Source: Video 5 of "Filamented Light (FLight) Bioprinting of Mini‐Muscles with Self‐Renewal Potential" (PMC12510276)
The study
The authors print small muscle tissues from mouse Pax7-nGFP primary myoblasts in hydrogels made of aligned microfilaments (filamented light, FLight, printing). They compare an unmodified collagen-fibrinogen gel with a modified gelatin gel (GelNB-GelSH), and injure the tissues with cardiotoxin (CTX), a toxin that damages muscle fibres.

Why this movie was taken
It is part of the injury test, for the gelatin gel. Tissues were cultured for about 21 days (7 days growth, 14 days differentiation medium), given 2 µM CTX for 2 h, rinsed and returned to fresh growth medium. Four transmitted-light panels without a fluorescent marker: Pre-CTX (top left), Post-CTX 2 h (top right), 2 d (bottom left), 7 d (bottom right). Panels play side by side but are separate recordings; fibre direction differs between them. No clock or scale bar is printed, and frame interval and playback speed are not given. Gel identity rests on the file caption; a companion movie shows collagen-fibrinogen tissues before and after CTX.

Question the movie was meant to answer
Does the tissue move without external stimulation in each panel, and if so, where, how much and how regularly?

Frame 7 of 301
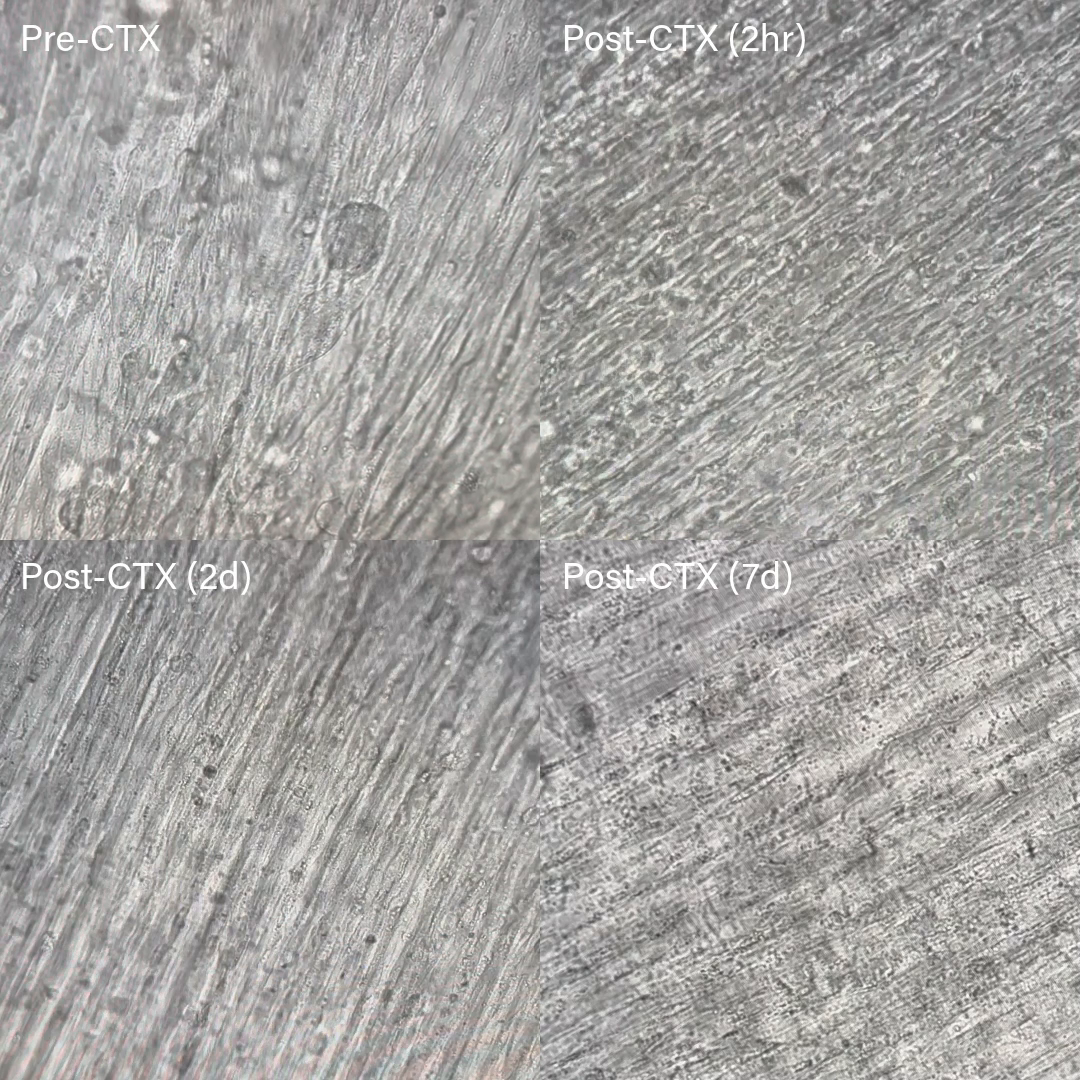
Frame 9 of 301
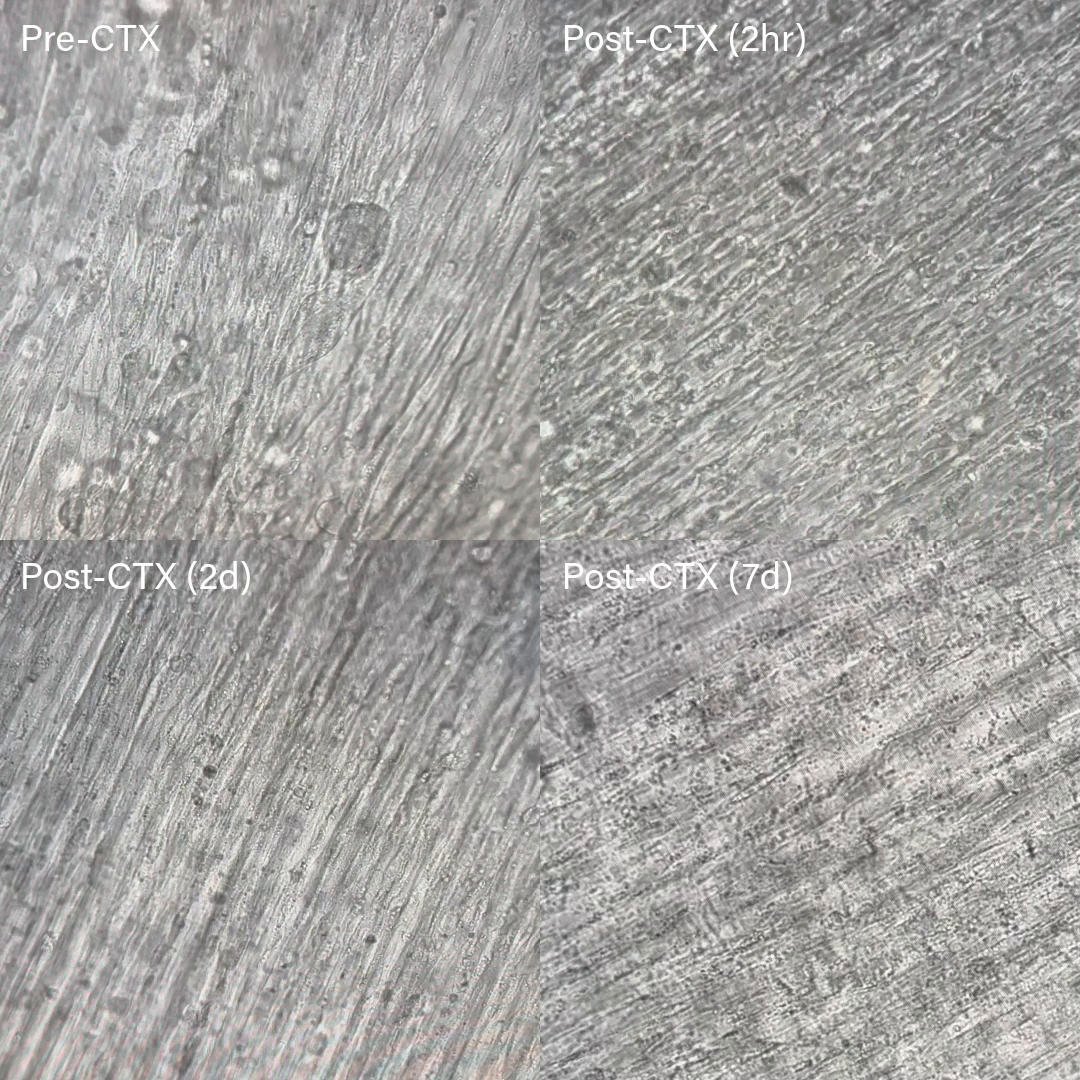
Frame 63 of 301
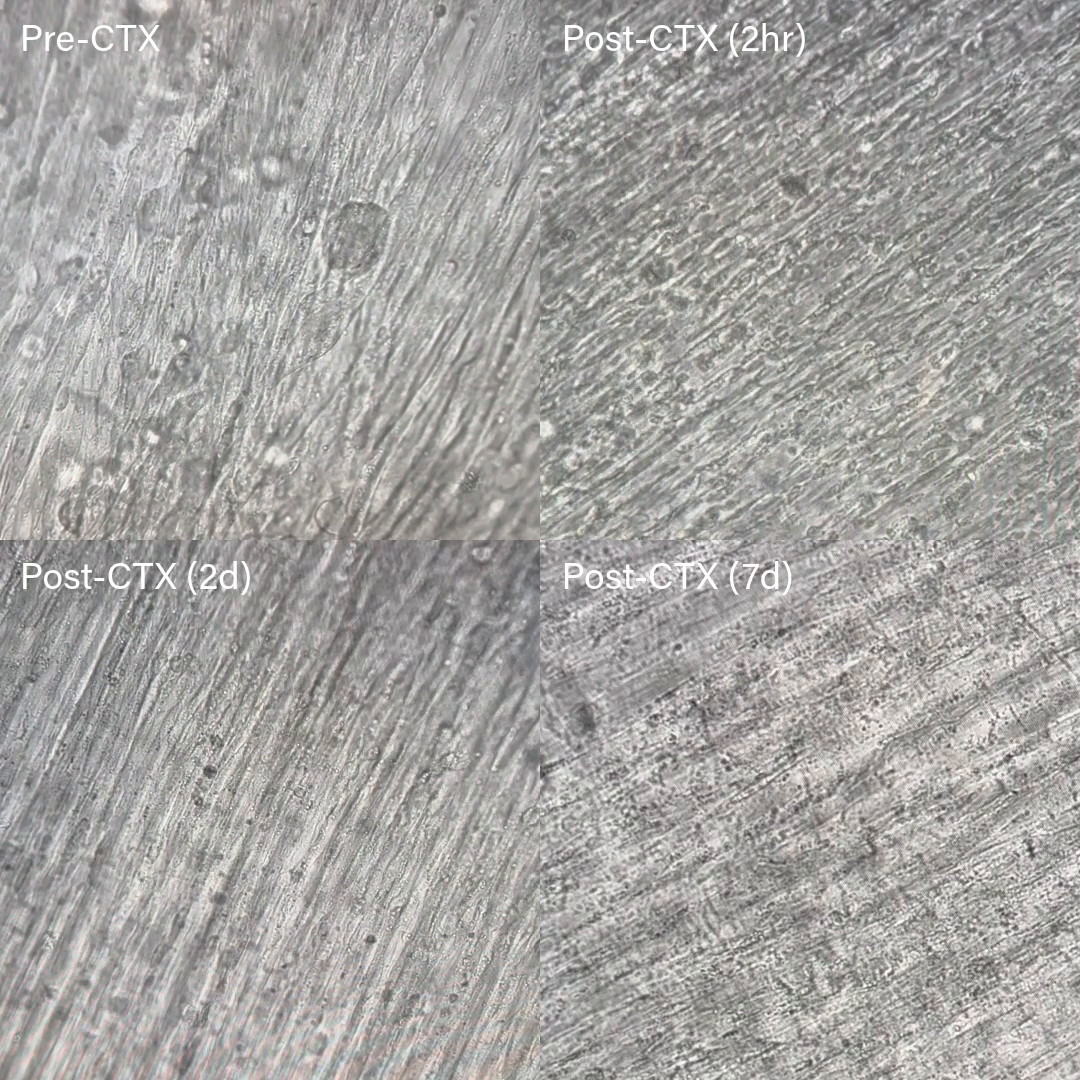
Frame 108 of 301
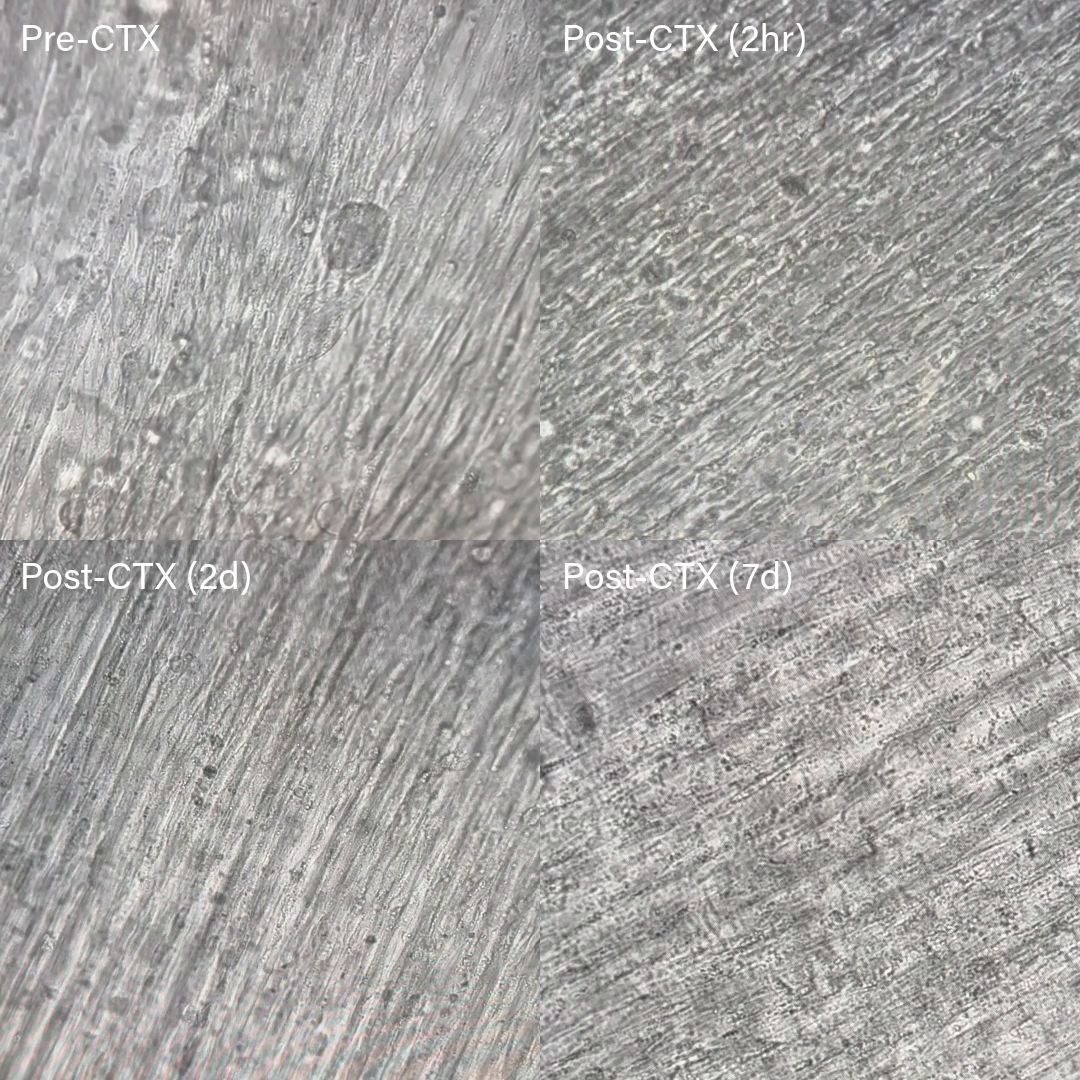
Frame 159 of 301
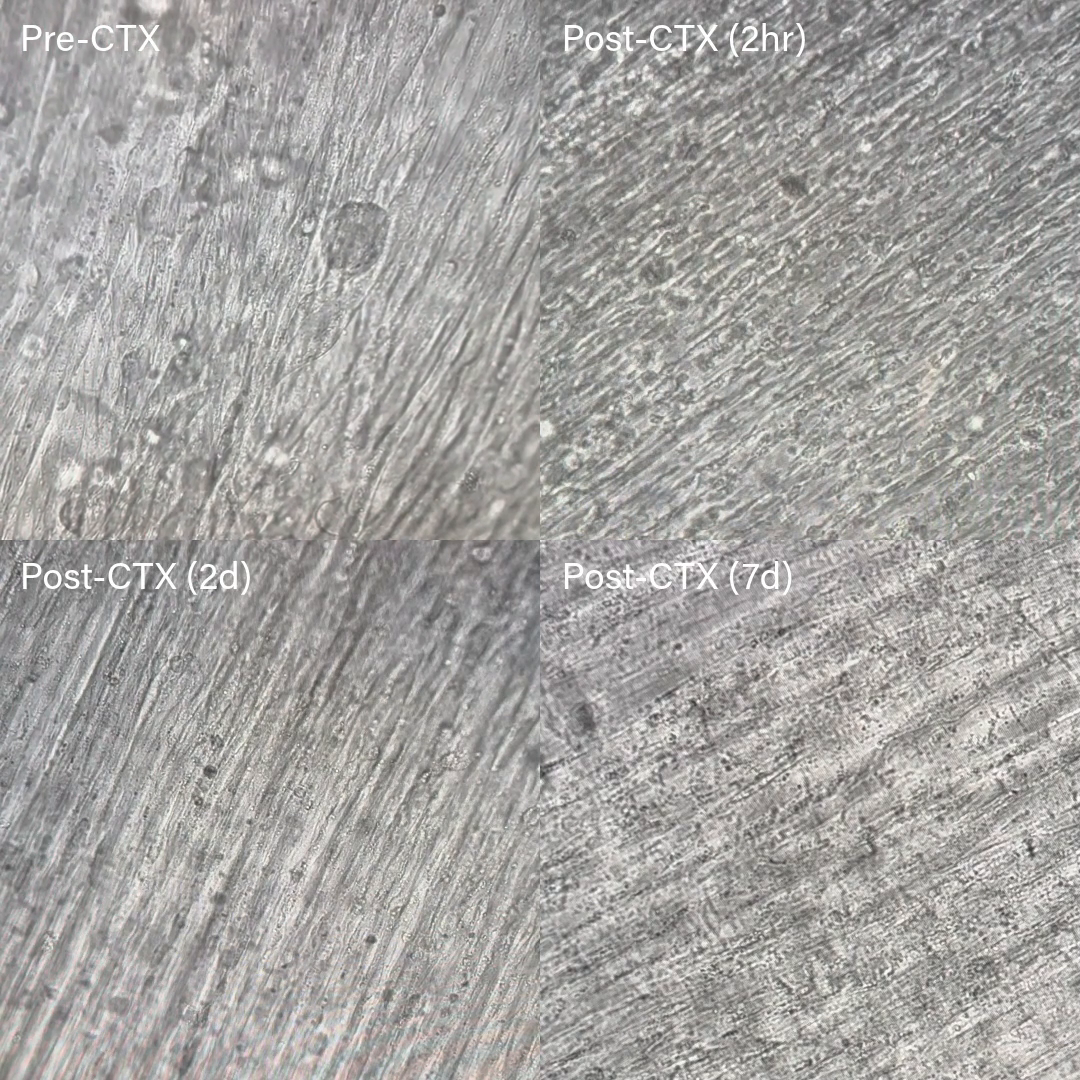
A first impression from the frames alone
One uninjured bundle slows progressively while its in-series neighbour keeps time. By the notes' measurements, the second bundle contracts near frames 78, 98, 115, 132, 150, 171, 193, 218, 258 and 287. Its interval therefore grows from about 17 frames to 22, 25 and 40, then 29. The first bundle holds 7.8 ± 0.6 frames throughout. Cooling, medium acidification or light damage would be expected to reach both bundles, so a change confined to one suggests a local cause. Inference: the second bundle's myotubes may be losing excitability or accumulating inactivation, or they may simply be irregular. With few intervals, a real trend is not secure.

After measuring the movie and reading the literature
One muscle bundle slows while neighbours keep time
In one clip of an uninjured printed mini-muscle, one of three independently twitching fibre groups twitched evenly for eight intervals and then more slowly for five, at undiminished strength, while its two neighbours did not slow; the change may be no more than random drift in its rate.

The limits come first. The claim rests on one fibre group of three in one tissue, with 13 intervals of which five are long. The decisive statistical test does not support more than drift: a rate that wanders at random gives as strong a trend in 15% of simulations. No voltage, calcium or longer recording exists to test a cause.

What is seen is solid. The pre-toxin panel holds three fibre groups, each with its own clock. One beats every 7.86 frames, another at the left edge every 5.95, and an upper group more slowly. Two separate tracking methods find the same 14 upper beats, far above background. The reader's ten are among them; four earlier ones were missed.

With the full record the pattern changes. Eight intervals are steady at 17.75 +/- 1.08 frames, and from about frame 150 they run 20.4, 21.6, 25.5, 39.5 and 29.2. This is a steady rhythm followed by slowing, with the last interval shorter than the one before. The other two groups do not slow over the same frames (7.92 to 7.82; 5.96 to 5.94). That excludes changed playback, cooling or any other whole-field cause. Beats do not weaken, so the group is triggered less often rather than contracting more feebly. Whether it lies 'in series' with its neighbour is unproved; the shortening zones look side by side and overlapping.

Shuffling the intervals rarely gives such order (p 0.00075), which disfavours simple irregularity, but the intervals are correlated (0.65) and that is what slow drift produces. The other movies give mixed guidance. Collagen-fibrinogen tissues pause and restart, and one group seven days after toxin shortens its interval, so rates do wander. Against this, the three clearly regular units isolated elsewhere drop whole beats and none slows gradually. I put ordinary drift at about 60% and progressive loss of excitability at about 22%.

The paper says that spontaneous contractions were irregular in frequency and plots a single 5-second rhythm for this tissue (Figure S13). It shows neither the separate clocks nor the slowing; Figure S12 shows only stains. The nearest work opened, electrode recordings of mouse myotubes, describes sparse and tonic units side by side in young cultures. Left as new is one group slowing beside two steady ones, seen once. It is a modest case of known irregularity. Several minutes of calcium or voltage imaging in replicate tissues would decide.

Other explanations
1. Progressive loss of excitability in this group (sodium-channel inactivation, ion accumulation, pump-driven hyperpolarisation), about 22%. For: ordered lengthening, all-or-none beats of constant size, neighbours spared. Against: not distinguishable from random drift, one unit, partial recovery at the end, no voltage or calcium.
2. Dropped beats at a constant underlying interval, about 10% as the whole account. For: 39.5 is close to twice 19.8, and three of three regular units in other movies drop beats (20 and 32 among 10-11; 20 among 11-12; 37 among 17-18). Against: 20.4, 21.6, 25.5 and 29.2 are not multiples of 17.7. A single dropped beat within a slowing rhythm remains possible.
3. Mechanical or electrical interaction with neighbours, about 5%. Phase against the 7.86-frame rhythm random (R 0.26, p 0.38); against the left unit weakly clustered (R 0.52, p 0.024, uncorrected), so not excluded.
4. Cooling, acid medium, whole-field light effects, playback change or detection failure, about 3%. Two rhythms in the same frames keep time and two methods agree on 14 of 14 beats. Local light damage is not excluded.

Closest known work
PMC6190753 (opened, passages), nearest: mouse primary myotubes on dense electrode arrays; early cultures have electrodes firing somewhat randomly, some sparse and some tonic, later the whole culture synchronises. Same: nerve-free units at different rates. Differs: 2D, electrical; no slowing of one unit beside steady neighbours in the passages read.
PMC12510276 (source, opened): reports irregular spontaneous frequency, one displacement trace per tissue, no unit-by-unit rates or trend.
PMC5095645 (opened, passages): rat myotubes mostly fire concomitant bursts and seem interconnected. Differs: synchrony rather than three unrelated rhythms.
What is left as new: one unit's interval lengthening beside two steady ones in a 3D tissue, n = 1. Slowing and stopping of fibrillation in denervated fibres is recalled as a known kind; one search found no open paper to test it, so it is only a lead.

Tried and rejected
Slowing throughout the clip: rejected, first eight intervals flat. Global cause or playback retiming: rejected, two other rhythms constant. Detection failure or small hidden beats: rejected by two methods. Fading beat size: rejected. Rest position or tone predicting the interval: not supported. Entrainment by the 7.86-frame rhythm: not seen. Trend beyond correlated drift in rate: test run and not passed. Failed code runs were repeated (checks as 30; a check as 40).
Tests that cannot be run here: a recording of minutes, known frame rate, calcium or voltage per bundle, replicate tissues.

